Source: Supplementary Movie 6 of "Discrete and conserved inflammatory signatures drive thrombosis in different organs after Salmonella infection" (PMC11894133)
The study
The authors infect mice with an attenuated Salmonella Typhimurium strain (SL3261, 5 x 10^5 CFU, intraperitoneal) and compare the spleen and liver, using tissue sections, flow cytometry and imaging in living, anaesthetised mice, to ask which host cells and molecules matter for clotting in each organ.

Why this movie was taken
It is part of the live imaging of immune cells and platelets in the spleen. A C57BL/6 mouse is filmed from 6 h after infection according to the caption (most other infected-spleen movies are at 24 h). The field includes a blood vessel. Injected antibodies label GPIb (red, platelets), Ly6G (blue, neutrophils) and F4/80 (green, monocytic cells and macrophages). Movie 5 is the non-infected counterpart with the same labels. Single panel; the printed clock runs from 0 to 01:06:30, read as hours:minutes:seconds, which would be about 10 s per distinct frame. Scale bar 100 µm.

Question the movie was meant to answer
Where are platelets, neutrophils and F4/80+ cells in and around spleen vessels after infection, and how do they behave relative to one another over time?

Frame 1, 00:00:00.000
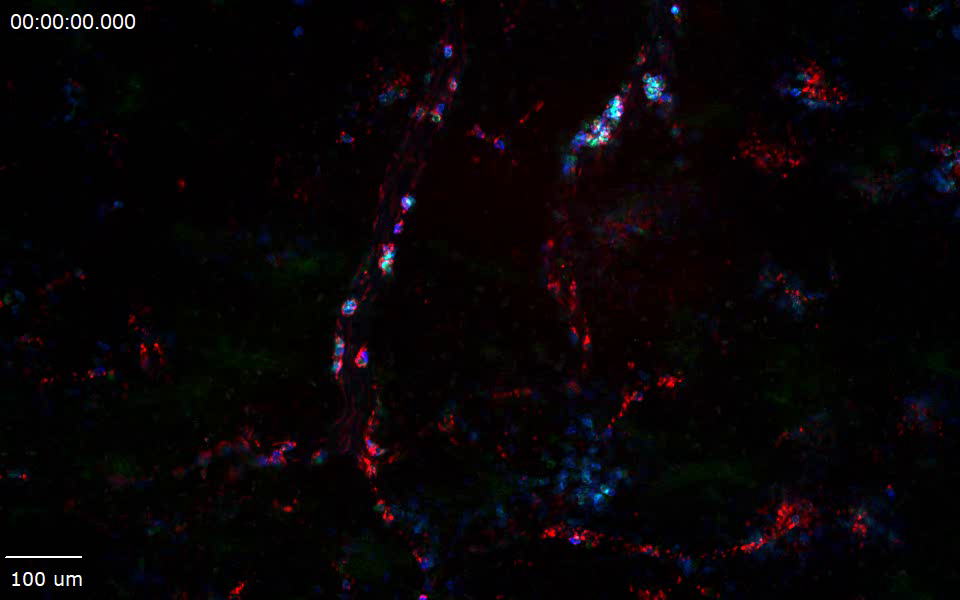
The spleen filters blood through an open red pulp, where F4/80+ macrophages clear debris and microbes, then drains it through sinuses into collecting veins. It also holds a reserve of platelets and neutrophils. Infection can turn these cells toward immunothrombosis: in other settings, activated monocytic cells supply tissue factor, while platelets and neutrophils bind each other and the endothelium. This movie probes whether the three populations come together after Salmonella, and whether their contacts last.

At about 6 h after infection, leukocytes are already associated with the vessels. Along the long vessel, roughly 40 µm wide, single Ly6G+ cells and small groups lie mostly near the walls, many bordered by GPIb signal, which suggests platelets attached to neutrophils. Between them, faint parallel GPIb lines run lengthwise through the lumen, as expected if platelets are flowing while the frame is scanned, so this vessel is probably open. In the neighbouring vessel-like tract, tens of cells pack into aggregates, the longer about 100 µm, where Ly6G, F4/80 and some GPIb coincide. That overlap could be neutrophils pressed against monocytic cells, cells carrying both labels, or signal stacked in depth or leaking between channels.

Outside these vessels, platelets form granular strings and patches, probably in red pulp sinuses and cords, some beside looser Ly6G+ and F4/80+ groups. Part of this may be the normal splenic pool. Fibrin is unlabelled, and one frame cannot show whether the leukocytes stay, so these are cell aggregates, not proven clots.

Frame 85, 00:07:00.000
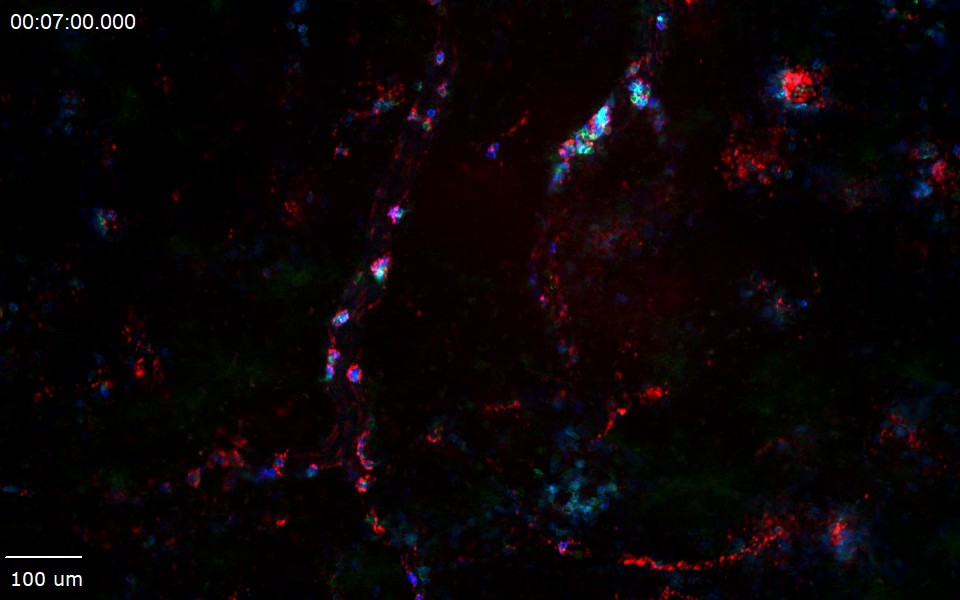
Most vessel-associated leukocytes are arrested while platelets stream past them. Fine GPIb lines fill the lumen of the long vessel in a pattern that changes with every 10-second frame, yet most Ly6G+ cells hold their places apart from a shared tissue drift, and many keep their GPIb border. The vessel is therefore probably open, and these cells are held by adhesion to endothelium with platelets attached. Similar lines appear in the tract below the packed Ly6G/F4/80 aggregates, suggesting that these do not fully block it either.

One cell does move. A small Ly6G+ cell with some GPIb waits about 35 µm from the single neutrophil midway along the vessel until about 4 minutes, then closes in at roughly 7 µm per minute and has merged with it by 7 minutes. This is probably crawling along the wall; in mouse cremaster venules neutrophils crawl at about 10 µm per minute (PMC4007766).

The aggregates persist, and the longer one gains GPIb near its lower end, so cells may be rearranging or platelets joining. Outside, a platelet patch bordered by Ly6G+ and F4/80+ signal more than doubles its GPIb area, rising steadily from the start, while platelet signal weakens in the tract below the aggregates. A change in focal depth could contribute, so net recruitment is unproven.

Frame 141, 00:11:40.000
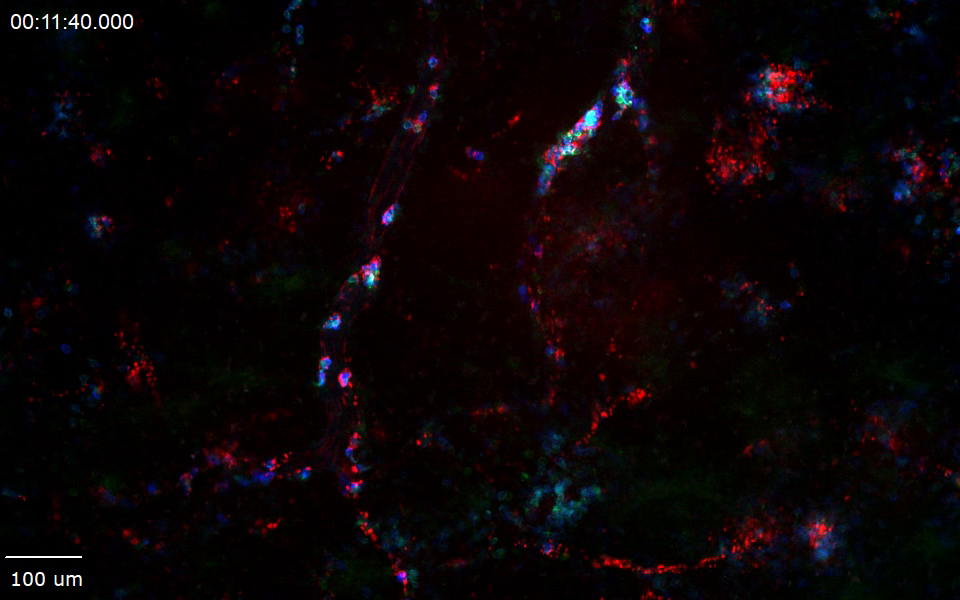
The vessel-bound neutrophils stay arrested, so adhesion now lasts at least 11 minutes, and GPIb lines still stream lengthwise past them. Along the long vessel the Ly6G+ cells shift almost together with the tissue, and several keep GPIb signal, consistent with stable platelet-neutrophil contact. The two Ly6G/F4/80 aggregates also hold together, neither breaking up nor clearly growing. From about 10 minutes a small Ly6G+ projection appears beside the smaller aggregate and remains there. It is probably a neutrophil joining or stretching from the mass, although a cell coming into focus would look similar.

The platelet patch that became dense looks granular and broader, and its GPIb area keeps rising by about a third, so this is continued spread or gain rather than reversal. A second platelet patch next to it also enlarges. Platelet signal returns in the tract below the aggregates and at the end patch of the long string, while neighbouring platelets look more distinctly punctate. Platelets are probably collecting slowly in these extravascular spaces, but shifting focus or continued labelling by the injected antibody could add to the signal.

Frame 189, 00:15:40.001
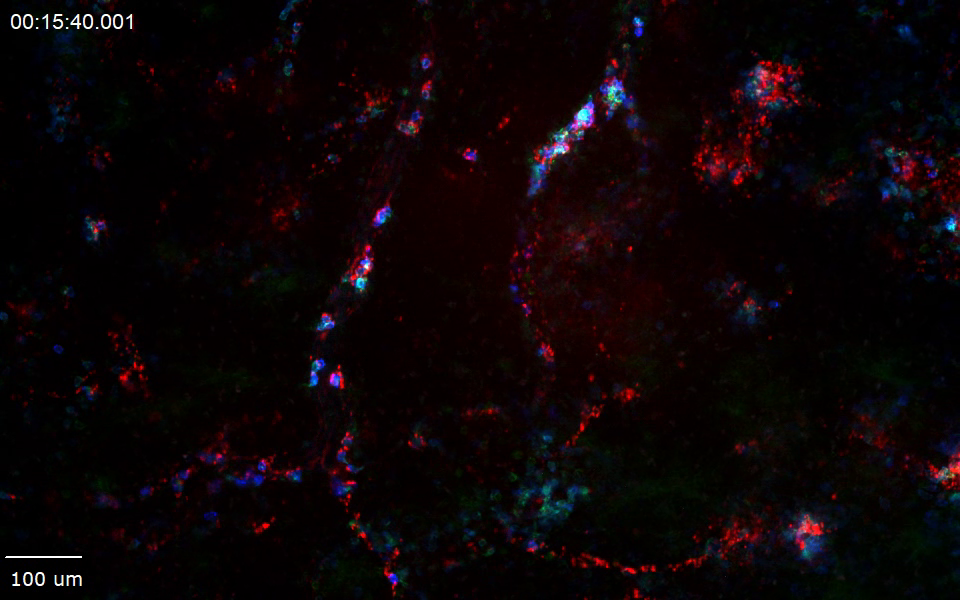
Neutrophils stay arrested on the vessel wall, now for over 15 minutes, but one attached group is being remodelled. Midway along the long vessel, a compact Ly6G+/F4/80+ cluster with platelets becomes a chain lying along the vessel, from about 40 to at least 50 µm. Its GPIb+ part extends away from a rounded leukocyte at the other end, and the change builds from about 13 minutes on, while neighbouring cells keep their spacing. Leukocytes are probably crawling or being stretched by flow while still tethered, perhaps with platelets joining, though flow direction is not visible.

The single neutrophil next to this group loses much of its GPIb overlap, so its platelets may have detached or moved around it. Platelet contact therefore looks more changeable than neutrophil arrest.

The two large aggregates persist without clear growth. Platelet signal in the tract below them rises, and the platelet patch outside the vessels again gains GPIb area, slowly. Both gains fit gradual platelet retention, although focus or antibody labelling could account for part of them.

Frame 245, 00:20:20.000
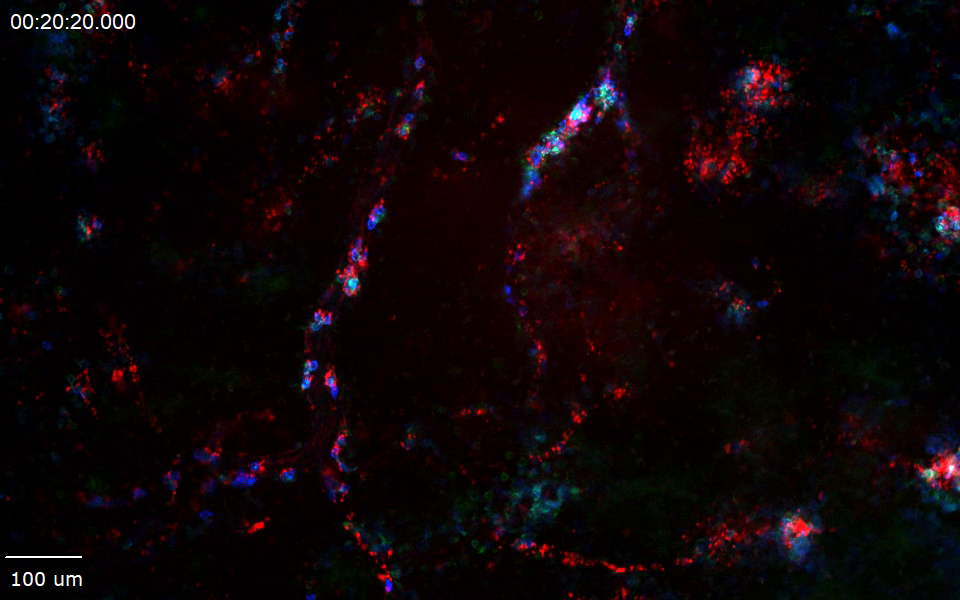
Neutrophils stay arrested past 20 minutes while the platelets around them keep redistributing. In the chain midway along the long vessel, GPIb signal, earlier concentrated away from the rounded Ly6G+/F4/80+ leukocyte, comes to border that cell from about 17 minutes and remains there. Platelets are probably shifting over the leukocyte surface or being newly captured, although rotation of the cluster could look similar. Farther down, one neutrophil of the pair elongates along the vessel, with GPIb toward one end. It may be polarising to crawl or being stretched by flow while still attached.

The longer aggregate keeps its overall extent, but from about 18 minutes its upper part shows more GPIb overlapping Ly6G, suggesting platelet-neutrophil rearrangement or platelet recruitment within a stable mass. Sparse platelet signal also extends along the Ly6G+ projection beside the smaller aggregate, so that projection may be cells lining a side branch rather than one stretching neutrophil. A focal shift could contribute to both changes, and neither establishes clot growth.

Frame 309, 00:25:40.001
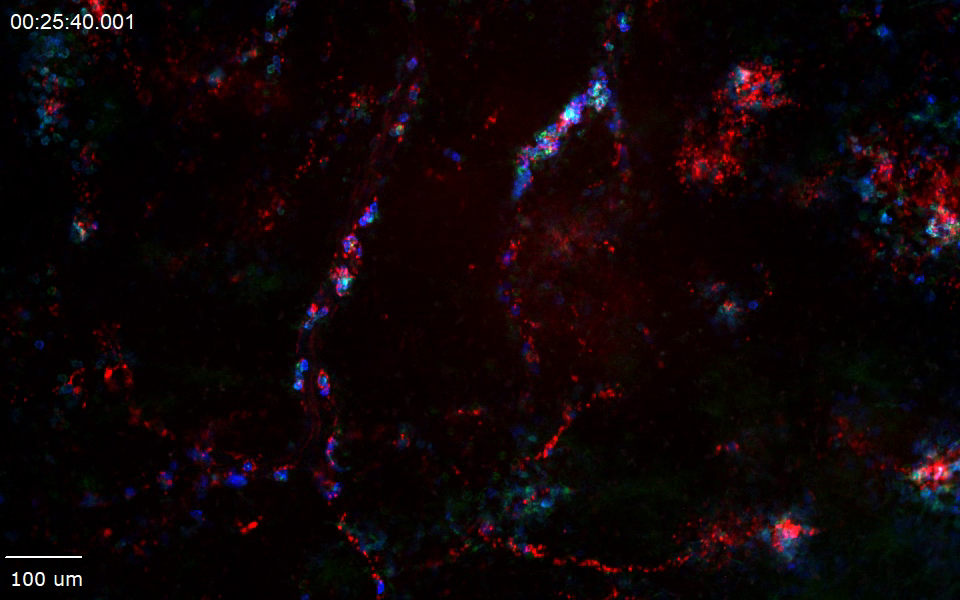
Neutrophil arrest now exceeds 25 minutes, while shapes and platelet contacts within the attached groups stay dynamic. In the chain midway along the long vessel, the upper part resolves into a Ly6G+ cell ringed by GPIb, about 10 µm closer to the single neutrophil above and farther from the bright Ly6G+/F4/80+ leukocyte below. This is probably slow crawling or rearrangement of a tethered, platelet-coated cell, well below the speed of free flow. Farther down, the elongated neutrophil of the pair becomes compact again late in the interval, so its stretching was reversible, or the cell has rotated.

The longer aggregate keeps its extent, but its upper part loses the added GPIb overlap, weakening my earlier suggestion of platelet recruitment there. Platelet strings farther below look more continuous, while the tract just beneath the aggregate dims. Leukocytes elsewhere sharpen into distinct rings, so a focal shift probably contributes. Clot growth inside these vessels remains unsupported, whereas the dense platelet patch outside them gains about a quarter in GPIb area.

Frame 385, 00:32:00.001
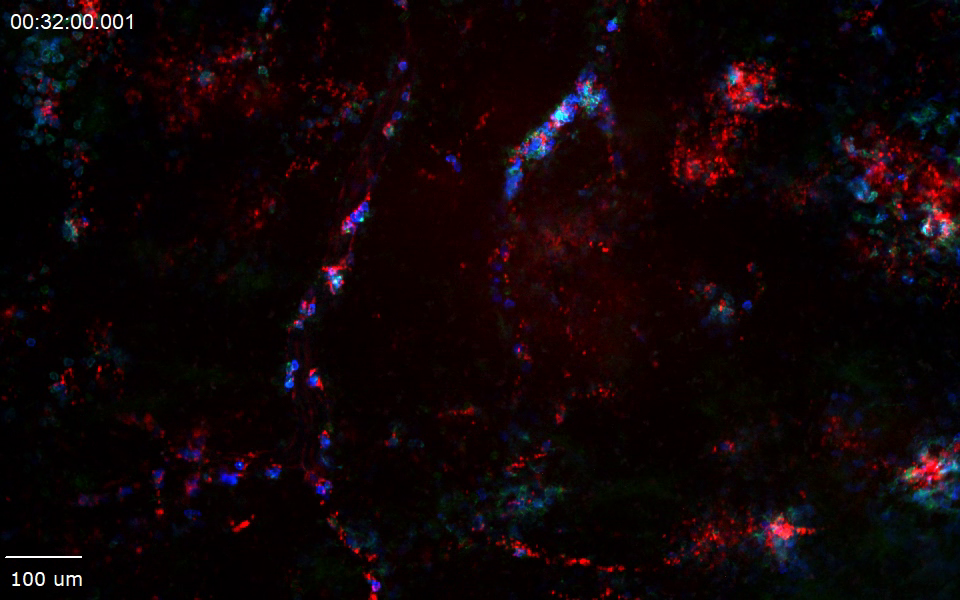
A platelet-coated leukocyte has now migrated along the vessel wall and joined a neighbouring neutrophil. The Ly6G+ cell with GPIb signal that had begun separating from the chain leaves the bright Ly6G+/F4/80+ leukocyte behind and by about 31 minutes touches the single neutrophil above. Its spacing from that cell shrinks by roughly 20 µm in about 4 minutes, near 5 µm per minute, while other attached cells largely keep their order. This is below the roughly 10 µm per minute of neutrophils crawling in mouse cremaster venules (PMC4007766), but supports crawling over stretching of the chain, although slow displacement by flow remains possible. It also repeats the earlier arrival at the same neutrophil from the same side. Platelet signal stays along the joined pair, so the platelets were probably carried with the cell.

Flow continues past these cells: lengthwise GPIb lines persist, and at 27:20 an elongated Ly6G streak crosses the lumen for a single frame, probably a neutrophil passing without arresting.

The two large aggregates keep their extent beyond 32 minutes despite internal rearrangement. The platelet string below them fragments, while a broad platelet field beside the upper long vessel roughly doubles from about 26 minutes. Recruitment or a focal change could explain this.

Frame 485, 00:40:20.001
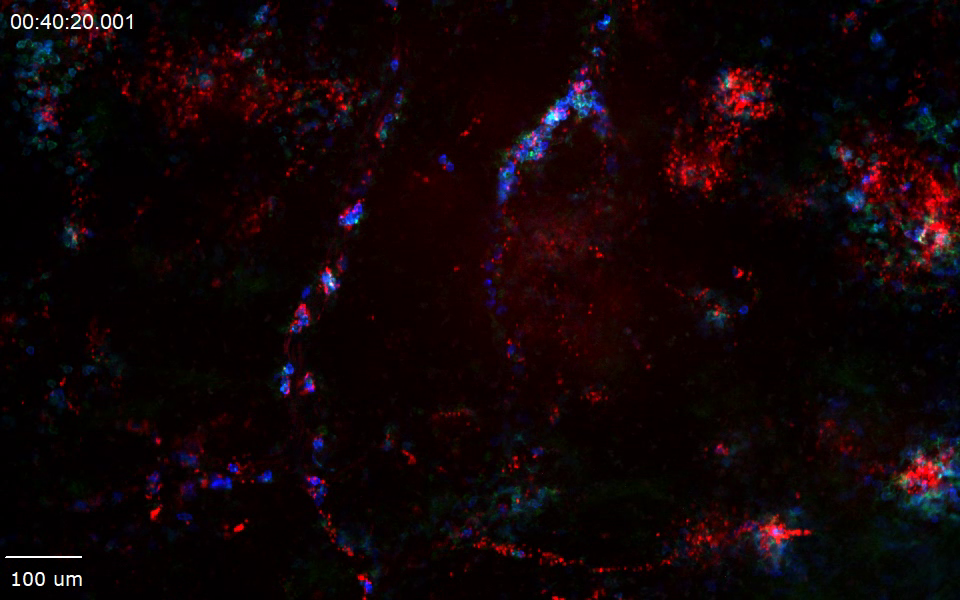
The newly joined pair stays together on the vessel wall for a further 8 minutes, so this contact was not a brief pass-by. Its outline shortens from a chain into a compact Ly6G+ cluster with GPIb signal, as if the crawling cell settled against its neighbour. The next group below the bright Ly6G+/F4/80+ leukocyte also tightens, with GPIb more prominent over its Ly6G+ cells, probably through closer platelet contact or cell rotation. Platelets still stream between these groups as lengthwise GPIb lines.

Outside the vessel, a Ly6G+ cell in the platelet-rich region appears to approach a bright focus where F4/80 and GPIb overlap, closing roughly 20 to 25 µm from about 33 to 39 minutes and lying beside it at 40 minutes. That pace fits neutrophil migration, although neighbouring cells may be confused. Near a small F4/80+ group, a compact GPIb+ focus beside a faint Ly6G+ cell brightens from about 38 minutes, possibly early platelet accumulation. The broad platelet field beside the upper long vessel doubles in GPIb area, by recruitment or a change of focus.

The large aggregates persist without clear growth but lose about a third of their GPIb area. Below them, Ly6G+ cells now resolve in single file as platelet signal fades, showing that neutrophil arrest need not track visible platelet contact.

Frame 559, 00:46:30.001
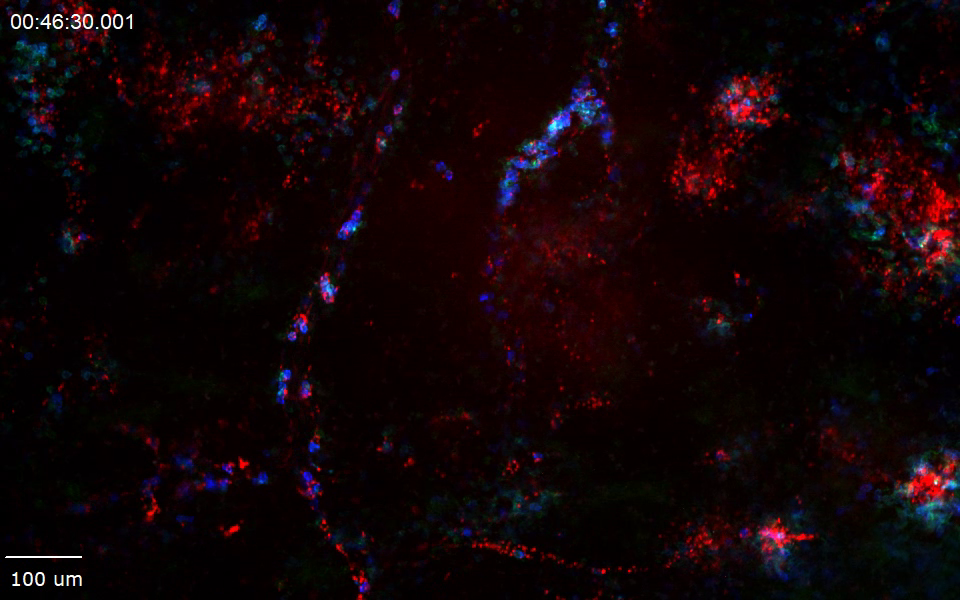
Platelet contact keeps weakening here, while neutrophil arrest on the vessel wall passes 46 minutes. The compact GPIb+ focus near the small F4/80+ group, which I flagged as possible early accumulation, peaks at about 40 to 43 minutes, then shrinks to about half its area and is still present at the end. The Ly6G+ cell beside that group stays, so some platelets probably dispersed or moved away, although they could have left the focal plane.

Along the long vessel, the attached groups keep their order but loosen. The joined pair lengthens along the vessel again with less GPIb around it, and a Ly6G+ cell protrudes from the group below the bright leukocyte. Tethered cells are probably repositioning without detaching. GPIb lines still run lengthwise through the lumen, and at 46:00 a Ly6G+ profile appears beside the lower pair for one frame, probably a passing neutrophil.

The large aggregates keep their extent while their GPIb area falls by about a further quarter, and Ly6G+ cells become more distinct in the side limb from about 43 minutes. Below the longer aggregate, the single file thins to one bright cell and a few faint ones, through crawling, detachment or shifting focus. Nothing indicates clot growth in these vessels, although the broad platelet field outside still gains signal until about 44 minutes.

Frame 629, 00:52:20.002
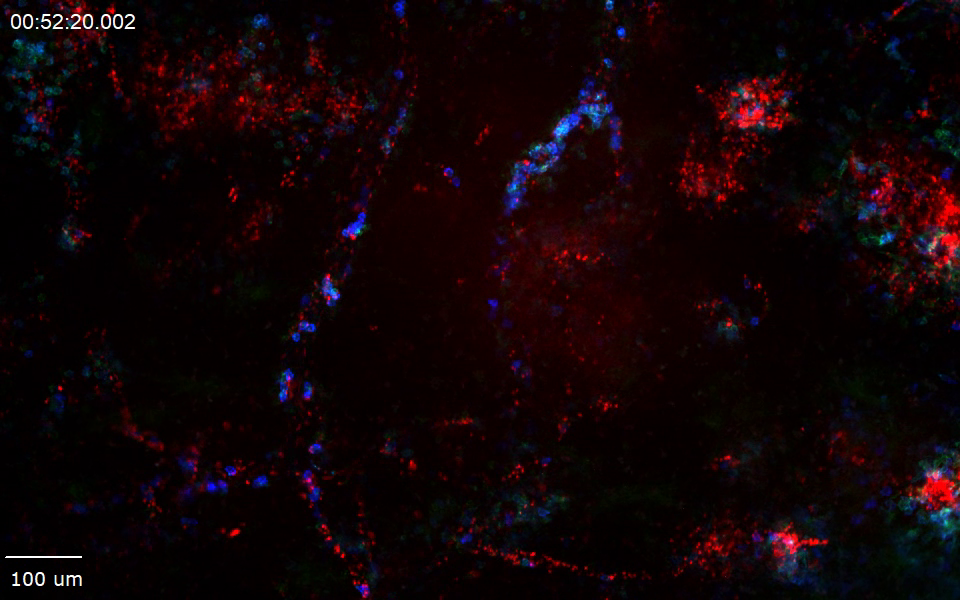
Flow through the long vessel probably slows while its neutrophils hold their places past 52 minutes. From about 46 minutes the long, parallel GPIb lines in the lumen give way to short dashes and round spots, though their arrangement still changes from frame to frame. Platelets moving more slowly during the scan would look like this; a focal shift toward the wall is another possibility.

Attached neutrophils meanwhile lose platelet cover, the share of Ly6G+ area with GPIb falling from roughly a third to a fifth while Ly6G area barely changes. In the lower half of the vessel, one group that carried prominent GPIb now shows separate neutrophils with little, and in the pair just below, GPIb lies within one partner and largely leaves the other. Along the side tract lower down, GPIb patches fade, yet several Ly6G+ cells remain. Platelets are probably detaching or shifting between cells, since refocusing alone would less easily spare the neutrophils.

Beside the small F4/80+ group, an elongated Ly6G+ cell becomes prominent at about 48 minutes and dims within about a minute. GPIb+ spots then trace the same arc, while the neutrophil nearest the group stays. This suggests a small curved vessel with brief cell traffic, so the earlier GPIb focus may have been transient platelet retention there.

The large aggregates persist but lose more GPIb.

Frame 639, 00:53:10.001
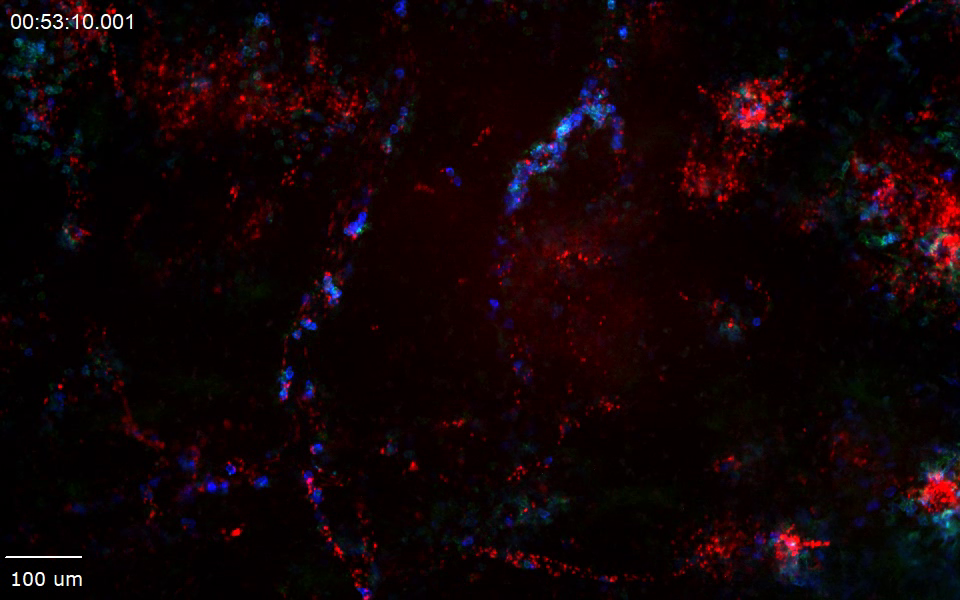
Platelets keep passing through the long vessel while its neutrophils stay attached, so the vessel still carries blood. Over these 50 seconds, scattered GPIb+ spots and short dashes, many elongated along the vessel, lie in the gaps between the Ly6G+ groups. Their pattern differs from one 10-second frame to the next, whereas the neutrophils keep their order and spacing. The marks are shorter than the long lines seen during most of the movie, which fits slower platelets, although a slight focal shift could contribute, and flow direction cannot be read. The adherent leukocytes therefore do not seal this vessel.

This tempers my last note: some GPIb contact that seemed to come and go around neutrophils may have been platelets passing by, rather than bound platelets detaching.

The longer Ly6G/F4/80 aggregate keeps its extent, with only small shifts in the GPIb spots around its ring-like middle. The extravascular platelet masses also persist, without clear clot growth in these 50 seconds.

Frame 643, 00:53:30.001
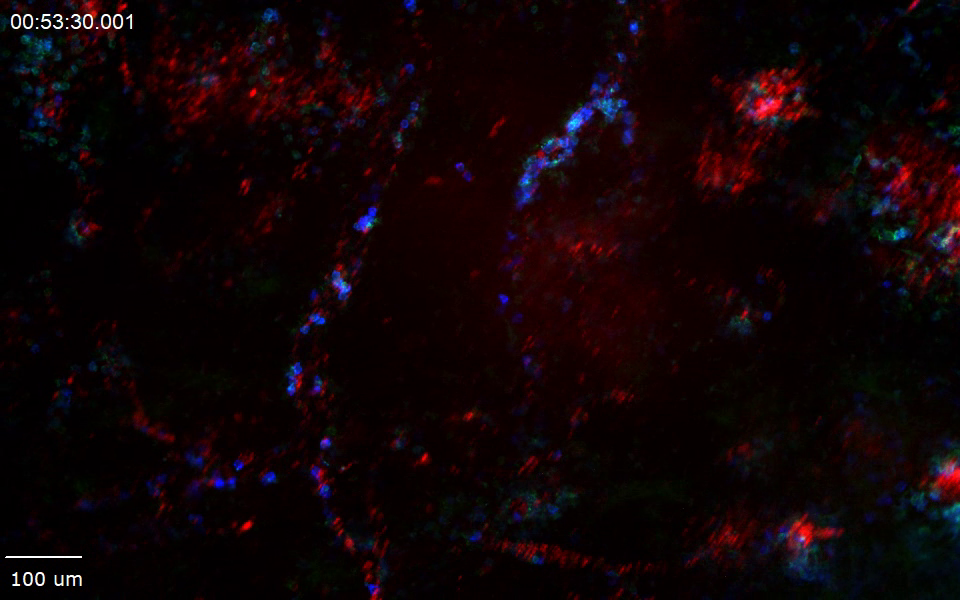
The spleen itself moved here, and its cells did not visibly change their behaviour. Between 53:20 and 53:30 the vessels, aggregates and extravascular platelet masses all shift together by roughly 10 to 15 µm, probably through breathing, gut movement or muscle relaxation in the anaesthetised mouse. Platelets throughout the field become parallel streaks, even in the dense masses that were punctate 10 seconds earlier. Tissue motion while GPIb was being recorded explains this better than sudden flow or platelet shape change. Ly6G+ cells stay rounder, probably because their signal was captured at a different moment.

Vessel-bound neutrophils keep their order and spacing through the jolt, and the longer Ly6G/F4/80 aggregate holds together, so these cells stay in place relative to the tissue. GPIb overlap with leukocytes is unreliable in this frame.

Streaks in this one frame say nothing about flow, since motion draws out every platelet alike. My inference of platelet passage does not rest on it: in the steady frames before, GPIb lines lay along the long vessel while outside platelets stayed punctate.

